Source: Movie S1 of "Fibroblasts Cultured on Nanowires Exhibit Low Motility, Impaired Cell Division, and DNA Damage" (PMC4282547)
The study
The authors culture L929 mouse fibroblasts, an immortalised cell line, on substrates carrying vertical gallium phosphide (GaP) nanowires of three lengths (1.5, 3.8 and 6.7 µm) and on flat control substrates, and study how the substrate affects cell behaviour.

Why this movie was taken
It is the flat tissue-culture polystyrene control, with no nanowires, to compare with the movies on plain GaP and on nanowires. Cells were left to adhere for 24 h before filming. Imaging is label-free phase holographic microscopy (633 nm laser) in a 37 °C incubator, captured at 1 min intervals; there is no fluorescent marker. It is a single panel. Brightness and colour report cell thickness, following the scale at the left: black through grey to white, then green for the thickest, from -1.26 to 11.09 µm. The clock at the left is in minutes (0 to 1498 min, about 25 h). The ruler at the top spans 534.3 µm.

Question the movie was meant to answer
How do fibroblasts on flat polystyrene behave over about a day, in their movement, shape, number and division?

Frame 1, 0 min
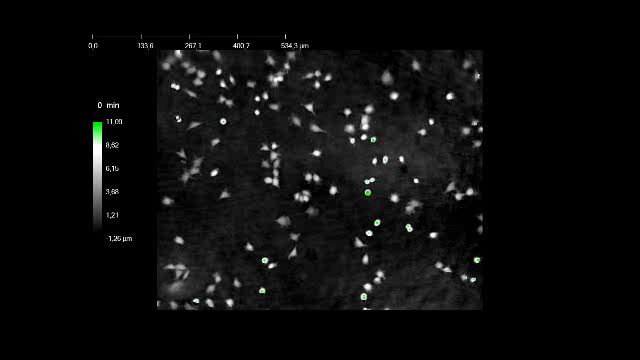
L929 fibroblasts crawl and divide while gripping the polystyrene through integrins, which bind adsorbed serum proteins and couple them to the actin cytoskeleton. Actin polymerisation pushes a thin front forward and actomyosin contraction pulls in the rear. For mitosis the cell loosens most adhesions and rounds up, then its two daughters respread. Thickness therefore reports cell state: a spread cell is low, while a rounded one is tall (assuming a uniform refractive index). The flat plastic sets the baseline for motility, shape and proliferation against which the nanowires can be judged.

After 24 h of adhesion the population is sparse and unsynchronised, with roughly a hundred or more cells, single or in small clusters, and plenty of bare substrate to move and grow into. Many cells are anchored, with low, polygonal bodies and short processes. A few are polarised, drawing out a long tapering tail that is probably a trailing edge. A minority are compact and round, the tallest reaching about 9–11 µm. Some of these are probably in mitosis, and touching round pairs could be new daughters, but poorly attached or dying cells would look similar. One frame cannot separate these; respreading as two cells would indicate division. Movement cannot yet be judged either.

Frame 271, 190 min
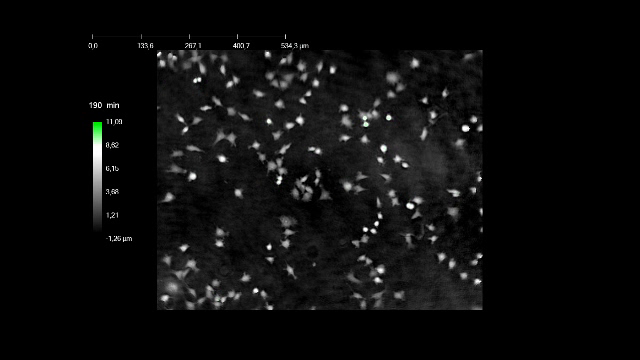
The fibroblasts are dividing in place, which settles many of the earlier doubtful round cells as mitotic. Near the field's centre, a spread triangular cell is still flat at 60 min, tall and round by 93, two small daughters by 123, and a pair of flattening cells by 157. Several neighbours follow the same course at different times, as expected of an unsynchronised population. Rounding probably reflects loosened adhesions plus cortical actomyosin tension and swelling pressure; respreading reflects renewed integrin adhesion and actin-driven protrusion.

Mitotic timing varies: two cells already tall at the start stay round until at least 60 and 93 min before splitting, perhaps a slowed mitosis. By 190 min fewer cells are very tall, so many of that cohort have finished dividing.

Between divisions, cells change shape repeatedly and shift mostly locally. The small central cluster has enlarged and opened, fed by divisions beside it, showing that daughters settle near their birthplace.

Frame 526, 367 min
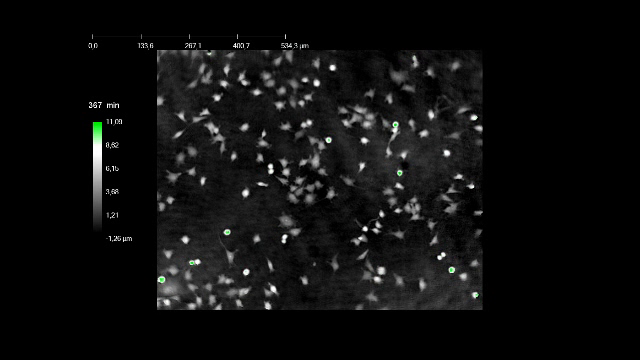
The population keeps proliferating, and a fresh group of cells has entered mitosis: about nine or ten now exceed roughly 9 µm, against only a few at 190 min. That earlier dip was therefore a lull, not a decline.

Rounding to splitting is usually quick. One cell left of the central cluster is tall at 250 min, a tight pair at 280 and two flattening daughters by 307; another is tall at 334 and a pair by 367. A third stays round from 250 to 280 and is constricting by 307, so it probably took longer to align its chromosomes and satisfy the spindle checkpoint. One cell right of the centre is still tall and undivided from 280 to 367; it may be delayed in mitosis, or failing.

The daughters quickly rebuild adhesions. The central cluster has widened and looser groups have opened where doublets sat, so divisions and local crawling probably enlarge them together. A few cells draw out long, thin tails, consistent with forward movement outpacing release of rear adhesions.

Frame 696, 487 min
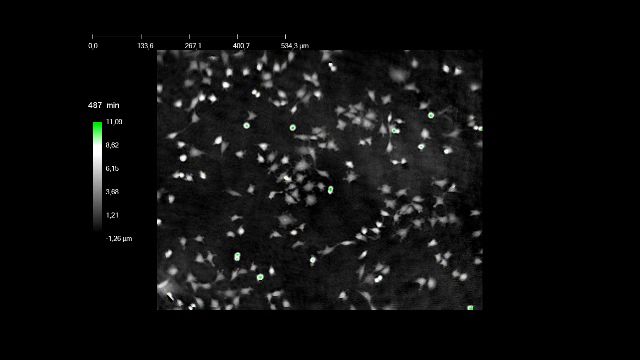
The fibroblasts keep cycling asynchronously: older mitotic cells finish as new ones round up, so at 487 min about ten cells or pairs are again very tall. A cell just left of the central cluster is compact at 385 min, tall at 409, a pair at 424 and two separated, flattening daughters by 487, so adhesion and spreading return within about an hour of cleavage. The slow cell right of centre, which I thought might be failing, does divide: still single at 409, it is a pair by about 417, some two and a half hours after it rounded. Its spindle checkpoint was probably delayed, then satisfied.

To the right of the compact group above the cluster, two sisters that were a pair by 376 min are still joined by a thin bridge at 403 and stand apart by 414, as expected of daughters crawling away from each other before the intercellular bridge is finally cut. A cell close below them rounds up by about 470 min.

The right-hand group widens and loosens, and cells near it form a head-to-tail file, probably mixing local divisions with short-range crawling. Much plastic remains bare.

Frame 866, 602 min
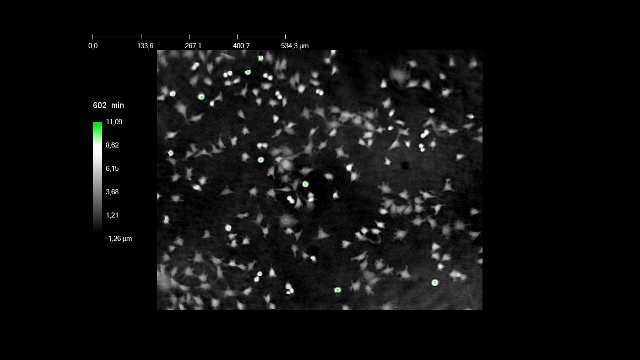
The fibroblasts divide at about the pace seen at 487 min. At 602 min about ten cells are singly round and tall and about as many fresh doublets lie among them; very tall bodies have numbered roughly 10 to 14 through this interval, while the population has grown from about 195 to 215. Cycle entry remains asynchronous.

Two neighbours right of centre show how mitosis varies. One stays round from 487 to 591 min and is a pair only by 602, probably held at the spindle checkpoint; the other is tall at 555 and split by about 580. Surroundings alone therefore don't set the timing. Two adjacent cells in the central cluster are both round by 563 and divided by 584, perhaps sisters from one earlier division.

The clusters are also scattering. The central group opens a gap, and the compact group above and right of it stretches into a loose band. Contacts are probably weak: mouse L cells are classically described as poor in classical cadherins, so crawling, perhaps with contact-driven repulsion, can pull them apart. The crawling is slow, with a typical net shift of only 7-8 µm in an hour, so daughters drift away from their birthplace over several hours.

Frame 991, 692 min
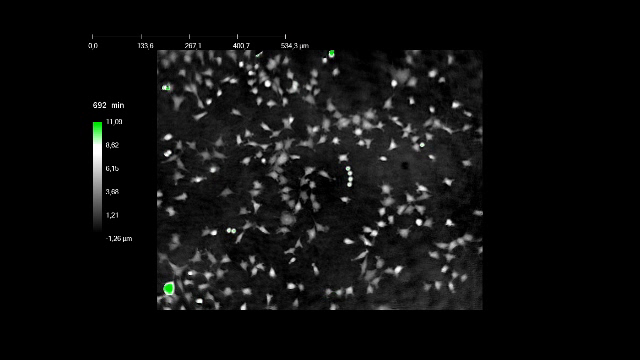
The fibroblasts are respreading after a round of division, and fewer new cells are rounding up: the fresh doublets of 602 min have become low, angular cells, and very tall bodies drop from about 14 before 600 min to five or six from about 630 min onward. The round cell in the lower part of the central cluster is a pair by 610-620 min and its daughters are flattening by 647.

Right of the cluster, two neighbours are both tall by 655 min and form a row of four small daughters by 683. They are probably sisters still near the same cycle phase. Above the cluster, a cell rounds by 632 min while keeping a thin tail, then divides by about 655. The tail is probably a retraction fibre; in other cells these preserve adhesion sites for respreading.

In the lower left corner, a broad, low mass that has lain there since the start compacts and brightens from about 632 min, then saturates the height scale abruptly between 677 and 680 min, as a round body at least 30 µm wide. It may be a polyploid cell rounding for mitosis, but detachment or a phase-reconstruction error is possible.

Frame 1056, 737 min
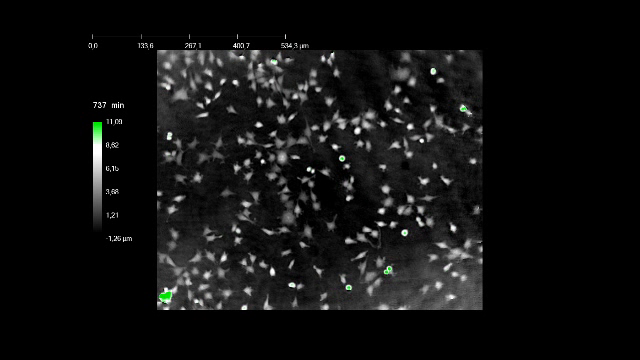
The fibroblasts are completing one round of respreading as a scattered new set enters mitosis, so the lull at 692 min was brief. The row of four daughters right of the central cluster is flattening by 707 min and angular by 719, as adhesions and protrusions are rebuilt. The cell just above it rounds by 713 and remains undivided at 737.

Entry can be abrupt: a spiky, spread cell in the lower right is still flat at 728 min and round by 737, suggesting rapid adhesion loss and cortical contraction. A nearby cell, tall by 698, is already a pair by 713; another, also tall by 698, constricts only around 728 and is a pair by 737. The cell inside the central cluster takes roughly 24 min from rounding to pair.

The huge lower-left cell becomes lobed and irregular from 719 min without forming clear daughters. This weakens my idea of simple mitotic rounding; abnormal division, blebbing, detachment or a phase error remain possible.

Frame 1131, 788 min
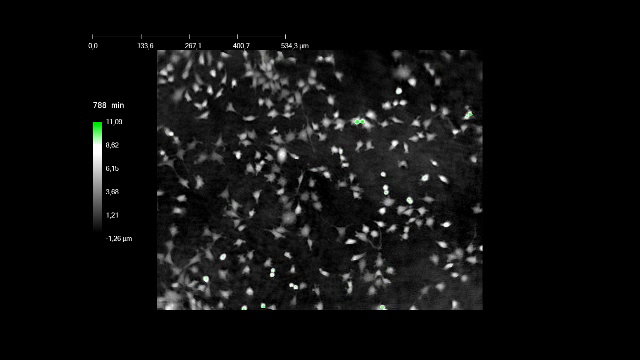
The fibroblasts entering mitosis at 737 min are finishing it while a few neighbours follow, so the lull is still giving way to staggered division. The cell above the former row of four splits by 752 min, about 40 min after rounding, and its daughters stay tall until 782. A round cell farther toward the lower right also splits by 752, but its daughters are low by 788, so respreading varies as much as mitosis.

Two neighbours to the right of centre show the same spread. One thickens by 752 min, is fully round at 760 and a pair by 770, so spindle assembly probably went quickly; the other rounds by 770, stretches at 786 and is cleaved by 789, as expected of anaphase followed at once by furrowing. A large cell in the central cluster is contracting and thickening, perhaps before mitosis.

The huge lower-left body loses its extreme height between 745 and 748 min, then flattens over the next quarter of an hour into one broad, low mass in the same place, with no daughters. The background was uneven around 737 min, and the ragged outline is probably partly a phase-reconstruction error, but the body had stood round and tall since 680 on a mostly steady background. A giant cell that rounded and respread without dividing fits best, though detachment and reattachment would look alike.

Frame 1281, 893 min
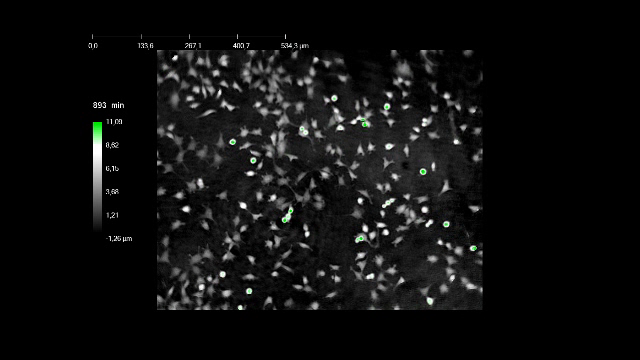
The fibroblasts are building another mitotic wave, with roughly a dozen very tall cells or pairs at 893 min, now including two unusually large cells. The one I saw contracting in the central cluster was indeed entering division: it is very tall by 806 min, lobed by 824, elongated by 839, and by 878 only respreading cells occupy its place. A second large cell, below the cluster, stays broad and flat until about 846 while a smaller neighbour touching it rounds up first; it then rounds within about ten minutes, is very tall by 863, and has become two bodies by 878, in a row with the neighbour. The large cell therefore divided, probably in two; whether the neighbour also divided is unclear. The size of both large cells suggests polyploidy, but without a DNA marker that is a guess.

Ordinary cells still vary: one right of the cluster stays round from 806 to 839 and is a pair by 860. Another farther right is already thick by 823 min but keeps a spiky, shifting outline, becomes fully round only around 855-870 and is still undivided at 893, so retraction can take longer than the round phase that follows.

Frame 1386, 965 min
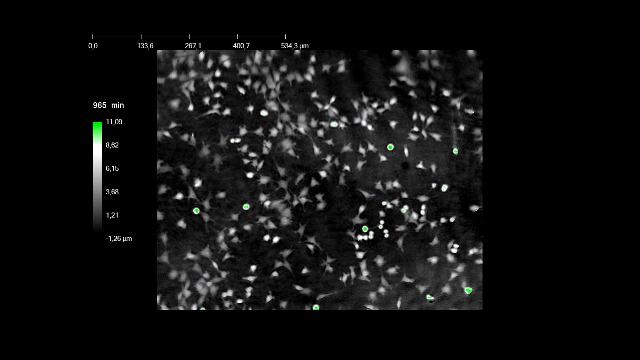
The fibroblasts pass straight from one mitotic cohort to the next, so division stays high at about ten very tall cells or pairs. The row of tall bodies below the central cluster is already flattening at 905 min, and the large cell's daughters are low by 920. Such fast respreading argues for living daughters rather than dying fragments; the small neighbour at the end of the row stays compact, with no sign of a split.

The slow cell farther right is a pair by 905 min, about 40 min after becoming fully round, so it was slow to retract more than slow to divide. Toward the lower right, another stays round from 893 to 944 min before dividing, whereas one above and right of the cluster is round at 944 and splitting by 965.

Respreading varies too. Daughters above the cluster become elongated by 965 min. A line of three small bodies to the right is best read as one sister from a division finished by 823 min lying against a cell that split by 894, not as a three-way division. Two of the three flatten around 935-945 min, but the one at the end is still compact at 965, well over an hour after birth. Below them, fresh divisions leave a tight patch of small round daughters, probably not yet spread enough to crawl apart.

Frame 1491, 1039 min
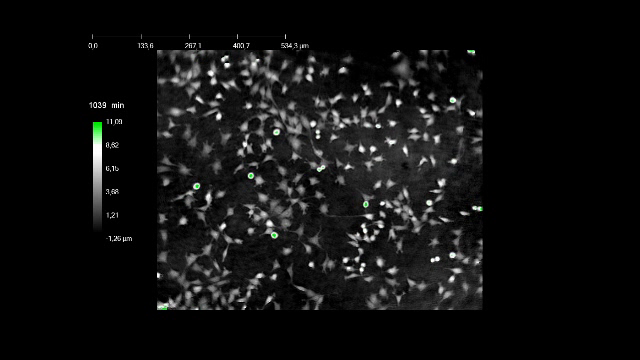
The fibroblasts keep dividing out of step, with about nine very tall cells or pairs again at 1039 min, while earlier daughters rebuild their adhesions. Four cells that were round at 965 min, two left of centre and two in the right half, have all divided by 992.

Cleavage and respreading are timed separately. The upper of the two right-hand cells is a pair by 977 min, yet its daughters stay tall and touching until 1015, then are low and angular by 1039. They probably pause before the cortex relaxes and integrin-based protrusion resumes. Near the field's centre, another cell is tall at 1003 and a pair by 1015, but its daughters remain compact at 1039.

The tight patch of small daughters on the right is loosening: cells at its upper right are now angular and spread, though the lower left stays compact. Delayed spreading therefore looks likelier than widespread death. A neighbour keeps a thin process roughly 100 µm long from 992 min onward, probably a tail whose far adhesion has not released.

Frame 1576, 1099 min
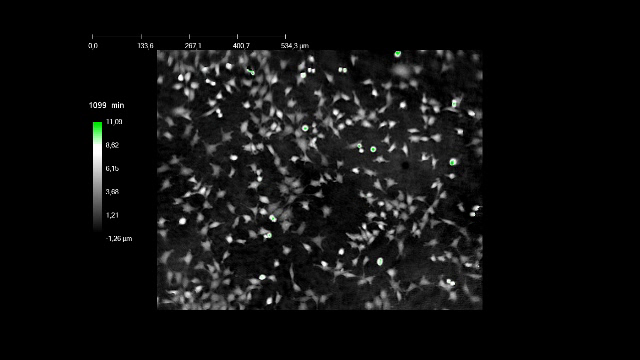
The fibroblasts keep staggering their divisions: three cells left of and above the central cluster that were tall at 1039 min become pairs, one by 1048 and two by 1060. Respreading remains separately timed. The uppermost pair is already low by 1081, whereas the daughters born by 1048 are still small and compact at 1099, although both sets probably rebuild the same adhesions.

Right of the centre, one neighbour is tall by 1060 and a pair by 1081; the cell beside it is tall by 1069 yet undivided at 1099. Another near the right edge stays round from 1060 onward. Toward the lower right, a tall cell becomes elongated at 1099, probably as anaphase stretches it before cleavage.

The tight patch of small daughters is now low, elongated and fanned out, supporting delayed spreading over death. The neighbour's 100 µm process is gone, so its far adhesion probably released and the tail retracted. Beside them, cells line up end to end while bare plastic widens toward the central cluster, suggesting crawling is redistributing cells as well as division.

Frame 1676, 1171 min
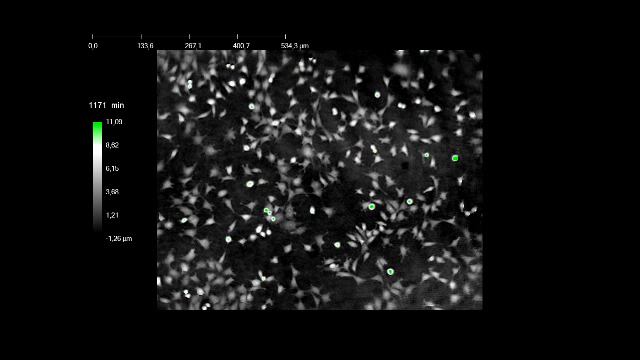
The fibroblasts keep replacing finished mitoses with new ones, leaving about ten very tall cells or pairs at 1171 min. The field is visibly fuller than at the start, yet division shows no clear slowing, consistent with available space and the weak contact inhibition typical of transformed lines.

The elongated lower-right cell is a pair by 1111 min, supporting anaphase. Above the centre, one cell rounds by 1111 and splits by 1123. Its neighbour to the right is tall by 1132 and only elongates at 1171, while the round cell right of centre, tall since 1069, divides around 1156. The cell near the right edge remains single after at least 110 min, probably arrested or long delayed by the spindle checkpoint, though a dying cell could look similar.

At the central cluster's left edge, two neighbours divide in succession, the first by about 1132 min and the second by 1171, locally crowding the cluster. Just above it, a broad cell thickens into a low dome without rounding; it may be polyploid, but its fate is unclear.

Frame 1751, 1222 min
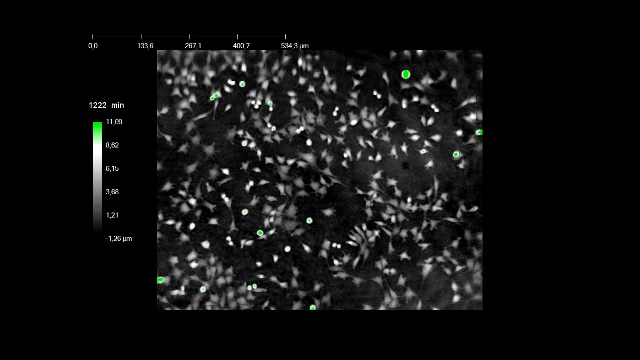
The fibroblasts keep turning over one mitotic cohort while building the next, with about a dozen very tall cells or pairs at 1222 min. Two neighbours right of centre and the tall lower-right cell are all pairs by 1186; by 1222 the left neighbour's daughters are low and angular. The cell elongating above the centre splits by 1177, supporting anaphase, yet its daughters remain compact about 45 min later, so respreading is still timed separately. Left of the central cluster, one cell rounds by 1186 and divides by 1204, whereas another, tall since about 1195, is still single.

The cell near the right edge remains undivided after at least 160 min, making mitotic arrest or death likelier than ordinary delay.

Near the upper right, a diffuse patch becomes a sharp, very tall body roughly 25 µm wide between 1195 and 1204. It may be a polyploid cell rounding, but the abruptness also allows a phase-reconstruction change or a detached cell. The low dome above the central cluster flattens without rounding, which weakens my suggestion that it was preparing to divide.

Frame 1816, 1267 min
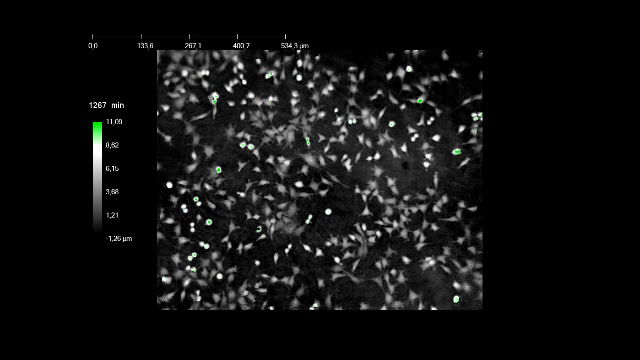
The fibroblasts are carrying a broad burst of mitosis through to cleavage, with over twenty very tall bodies in the field, the most since the first two hours. In the lower left, several cells are round between 1237 and 1252 min, and by 1267 six or so tight doublets lie there, so neighbours can divide nearly together despite the unsynchronised population. Around the central cluster, the tall cell at its left is a pair by 1228, and those on its right and above it are pairs by 1246.

The huge upper-right body separates into two tall bodies by 1234, about half an hour after it rounded, and these have lost most of their height by 1267. This favours division of a large, probably polyploid cell over a phase error.

The cell near the right edge, tall since about 1055 min, becomes two touching lobes by 1229. The lobes never spread or separate, and from 1265 they are again one tall, elongated body. Blebbing, a cleavage that regresses or a dying cell therefore remain as likely as a late division.

A tall cell below left of the cluster instead becomes irregular from 1246 without clear daughters. It may be blebbing and dying, or failing cytokinesis.

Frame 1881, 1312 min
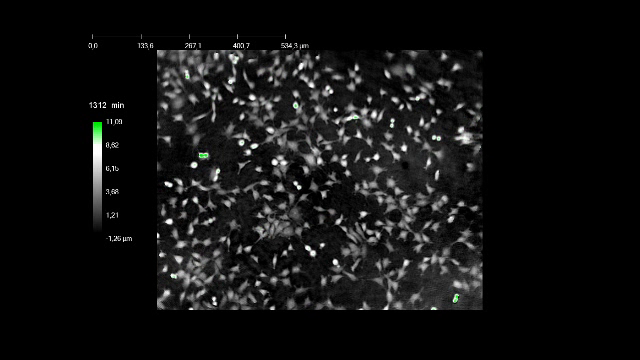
The fibroblasts are shifting from division to respreading. The tight doublets in the lower left have become low, angular cells by 1312 min, so that burst produced daughters that regained adhesion, and very tall bodies drop from over twenty to about eight.

Timing still varies. A round cell to the right of the central cluster is a pair by 1273 min and its daughters have flattened by 1303, whereas a pair formed by 1291 in the right half is still compact at 1312. A neighbour there rounds by 1282 and is a pair by 1312. On the left, a cell rounds by 1282 and is a large, tall pair by about 1292, probably after a prompt spindle checkpoint.

The irregular cell beside the cluster loses its height by 1312 without clear daughters. That makes failed cytokinesis or mitotic exit without division likelier than the death I considered, though crowding may hide daughters.

The long-rounded body near the right edge shifts as one piece, roughly 35 µm between 1273 and 1282 min, far faster than spread cells crawl here, comes to rest against other cells and blurs by 1303. It had evidently lost most of its grip on the plastic, which makes a dying or detaching cell likelier than a healthy late division.

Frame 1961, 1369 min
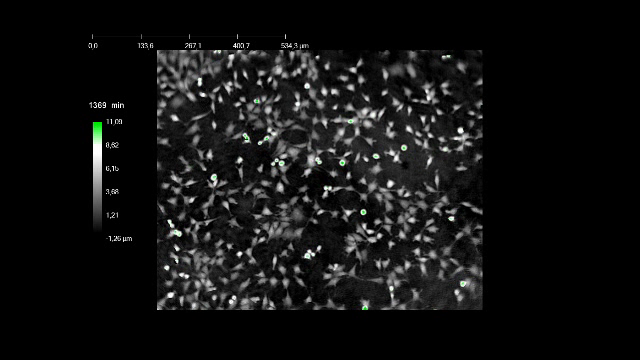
The fibroblasts are re-entering mitosis soon after the last respreading phase, so the drop in very tall cells at 1312 min was another brief lull. By 1369 min a dozen or more tall cells or tight pairs are scattered through the field. The large pair on the left stays tall until 1321 but is collapsing into low, spreading daughters by 1333, probably as cortical tension relaxes and adhesions reform. The round cell beside it is a pair by 1328-1333.

Above the central cluster, two neighbours are both very tall by 1333; one divides around 1348 and the other by about 1360, and both remain compact pairs. Below it, two round bodies come to touch. The upper splits by 1342 while the lower stays single, giving three bodies, so these were two cells at different points of the cycle, not newborn sisters. Below and to the right, a round cell splits by 1331 beside a small compact neighbour that was already there, so the three bodies are an ordinary pair plus that neighbour, not a three-way division.

To the right, two cells rounded by 1348 are pairs by 1369, whereas three others remain single. Even in this fuller field, division shows no clear slowing.

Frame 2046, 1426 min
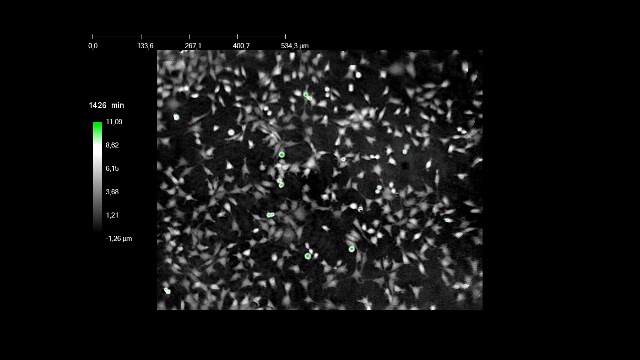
The fibroblasts are completing the mitotic round in progress at 1369 min while others round up, so proliferation continues with no clear slowing. Right of centre, the tallest cell elongates by 1387 and is a pair around 1396, consistent with anaphase then cleavage; its neighbour to the right stays round until 1387 and is also a pair by 1396. Some mitoses are brisk: a cell in the central cluster's left part is round by 1387 and a pair by about 1400, probably after rapid spindle attachment. One above the cluster thickens gradually, is properly round only from about 1400 and is a pair by 1420.

Respreading stays variable. The round cell on the left divides around 1396 and its daughters are low by 1426, whereas both right-of-centre neighbours' progeny remain compact.

Below the cluster, the lower of the two cells that touched did not divide with its companion: it stays single, rounds up further beside the companion's daughters and is very tall by 1408. It is probably entering mitosis about an hour after them, so contact does not bring neighbours into step.

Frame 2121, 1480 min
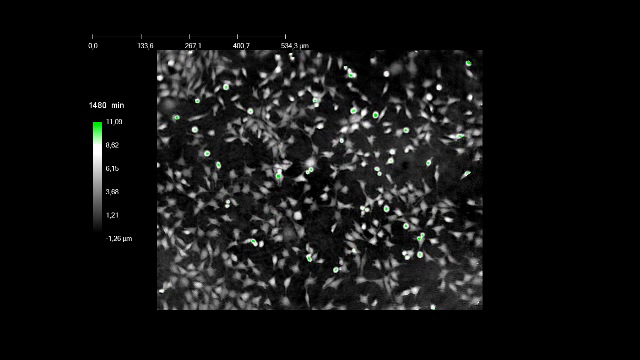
The fibroblasts are entering another broad mitotic wave. About 25 bodies are very tall at 1480 min, more than double the count at 1426 and similar to the burst around 1250, and many are single round cells across the upper and right-hand field. Because the population has grown over the day, to nearly 400 cells, this is only about one cell in fifteen and need not mean a shorter cycle. More than half of the plastic is still open, so density-dependent arrest has hardly been put to the test.

Beside the broad, thick cell at the centre, one neighbour rounds by 1447, elongates by 1471 and is a pair by 1480. Another to its right, also round by 1447, divides by 1465, so its chromosomes probably aligned sooner. The tall cell above the central cluster is a pair by 1435 and its daughters are low by 1480.

The large single body below the cluster elongates at 1438 and splits by about 1444, so it was a mitotic cell after all. By contrast, a pair in the cluster, formed by 1427, becomes one dominant tall body by 1460: one daughter may lie over the other or have flattened, or cytokinesis may have failed.

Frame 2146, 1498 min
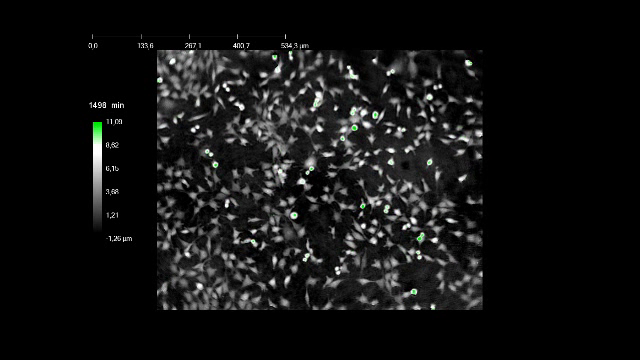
The fibroblasts carry the broad wave of round cells straight into cleavage: about ten that were single at 1480 min, mostly in the upper and right-hand field, are pairs by 1498. This confirms that most were mitotic, and the pairs appear minutes apart, as expected of an unsynchronised population.

The dominant tall body in the central cluster is two bodies again by 1489 and these are losing height by 1498. No extra round cell was seen to arrive, so overlapping sisters moving apart is the simplest reading, with a hidden neighbour or regressed and resumed cleavage still possible. New entries continue: a thick cell below right of the cluster rounds up around 1480-1489, and a neighbour in the upper right group is very tall by 1492. In the right half, two small round bodies become one irregular tall body from 1486, perhaps overlapping, re-fusing or dying.

Over about a day on flat polystyrene, the fibroblasts crawl short distances, divide repeatedly and respread. Their number roughly triples, yet open plastic remains between them, so they have not reached a density at which contact could be expected to stop division.

